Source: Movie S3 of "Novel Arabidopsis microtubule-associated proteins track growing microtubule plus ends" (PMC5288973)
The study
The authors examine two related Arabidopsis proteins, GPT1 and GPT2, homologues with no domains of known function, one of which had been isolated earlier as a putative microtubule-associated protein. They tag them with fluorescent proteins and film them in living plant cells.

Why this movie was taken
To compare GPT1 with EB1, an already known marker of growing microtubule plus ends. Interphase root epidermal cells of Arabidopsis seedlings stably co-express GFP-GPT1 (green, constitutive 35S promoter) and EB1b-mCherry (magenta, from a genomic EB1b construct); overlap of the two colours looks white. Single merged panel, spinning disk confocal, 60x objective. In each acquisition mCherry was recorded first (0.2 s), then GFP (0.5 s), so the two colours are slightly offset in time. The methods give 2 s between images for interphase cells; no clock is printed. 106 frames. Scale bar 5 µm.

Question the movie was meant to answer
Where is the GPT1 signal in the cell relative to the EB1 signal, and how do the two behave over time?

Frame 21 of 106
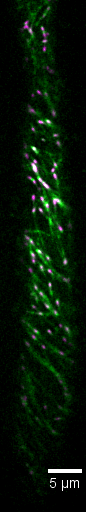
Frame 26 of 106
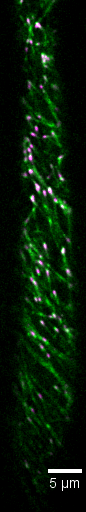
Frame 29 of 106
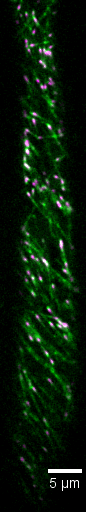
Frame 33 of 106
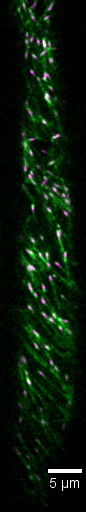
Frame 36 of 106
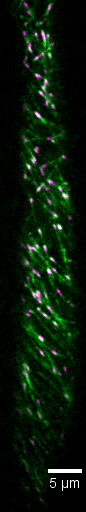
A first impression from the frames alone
One site at the cell margin repeatedly becomes a convergence point for comets and GPT1-rich filaments. Seen: intense double-labelled clusters appear at nearly the same place in frames 21-22, 54, 61-68, 82-94 and 103-106, often with filaments fanning out, and they disperse between times. The notes treat each as a chance meeting. Individual comets move about 0.3-0.4 µm per 2 s, so return to one site over about 170 s suggests a fixed feature. Established: cell edges and local nucleation complexes can organise cortical arrays, for example through CLASP or gamma-tubulin complexes. Inference: this may be a nucleation cluster, a bundle anchor, or a geometric edge that funnels tips. The frames do not show which way most tips cross the site.

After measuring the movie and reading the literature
Busy microtubule crossroads, not a special site
In one plant root cell, a spot near the edge repeatedly lights up with growing microtubule tips, but it looks like a busy stretch of a shared microtubule path, with no evidence that tips are made there or drawn in together.

The first reader saw bright double-labelled clusters returning to one place near the margin of a root epidermal cell and proposed a nucleation cluster, bundle anchor or edge funnel. None of these can be tested directly: the movie has no gamma-tubulin complex or CLASP marker and only one plane.

The return is real in this one cell. The site, about 1.2 µm inside the margin, is among the five brightest clusters in 41 of 106 frames, more than other places (37, 27, 26 and 24), and drift or repeated frames do not explain it. The detail is looser than claimed: frame 54 is another overlap about 1.5 µm away, and activity is present from frame 3.

Of 812 EB1 tracks, 38 visit the site. Thirty run within 20 degrees of one oblique line, 22 one way and 8 the other; 8 cross it. Frame by frame, comets on different filaments approach, overlap as one bright patch and separate. The inferred reading is a shared microtubule path with crossings. Whether it is a single persistent bundle is only partly supported: comet-free GPT1 peaked on the line in 2 of 5 time windows, close to it in 2, and away from it in 1.

The site has about twice the traffic of axially shifted tracks, but the busiest place in a shifted cell is usually almost as dense (p=0.10), and the busiest real place is mid-face, not here. Rendered tracks recur more than time-shuffled ones at this chosen place (24 frames against 14-22), a result against chance overlap, though not more than the best place in a shuffled cell (20-26). Comet counts show no synchrony, but that test would miss a moderate effect.

Nucleation is not shown. Margin births are 23 against a mean of 11 before cleaning and 13 against 6.5 after broken tracks are removed (p=0.26). A twofold excess is therefore possible but unproven.

Hot spots at least as persistent occur in 2 of 2 drift-free cells in other movies, including one eb1 triple mutant cell, measured with GPT1 alone. Two cells do not establish how common they are.

The source paper does not discuss such sites; Fig. 5 shows similar unmarked overlaps and tip profiles. Nearest in print, EB1 comets leave GCP-rich edges after division, and crossovers between cortical microtubules are frequent. What remains new is one description of a busy spot, most likely a crossroads near a curved edge.

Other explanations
1. Local nucleation cluster (0.08). For: raw margin starts 23 versus mean 11; after cleaning 13 versus 6.5, not significant. Against: ordinary starts per visit (10 of 38); two-way traffic along the path; many starts already bright, so broken tracks. Decisive test, a gamma-tubulin complex marker, not available.
2. Curved edge or focal geometry stacking tips in projection (0.15, may add to the main reading). For: about 1.2 µm from the edge, near where the outline widens. Against: the busiest place, (186,44), is mid-face. Single plane, so not excluded.
3. Capture or anchor site gathering tips (0.05). For: ends 13 of 38 visits, 97th percentile in number; small excess over time shuffling. Against: track breaks at crossings raise ends and starts alike; no synchrony detected, with weak power.
4. Drift, display or repeated frames: excluded.

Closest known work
Nearest: PMC3212562 (opened by passages): GCP2/3 at distinct sites on newly formed cell edges, EB1b-GFP emerging there where bundles meet edges, 88.8% moving away in cotyledon cells. Same: EB1 traffic at edge-associated sites on bundles. Different: outward polarity after division; here two-way traffic and no robust birth excess.
PMC4715342 (opened by passages): microtubule encounters in Arabidopsis, crossovers far more numerous than catastrophes, GFP-EB1b also used. Same: ordinary crossings; differs in tissue, and no recurrent-site map in the passages read.
PMC6124560 (opened by passages): EB1 and microtubule bundling; no fixed comet site in those passages.
PMC8211667 (search result only): nucleation sites along the lattice.
Left as new: only a description of one recurrent busy spot in one cell.

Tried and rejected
Drift, repeated frames and bleaching. Nucleation from raw starts, p=0.016, lost when broken tracks were removed. Count synchrony: negative but low power; intensity variance/mean 0.86 at (205,59) against 0.52-1.28 at other hot spots. Arrive only 9, depart only 13, pass through 3: unreliable, because the edge and track breaks bias it. Comet-free GPT1 bundle test: only partly supportive. Direction by episode: numbers too small (frames 79-95: 6 up, 5 down). spr1 recurrence: drift.

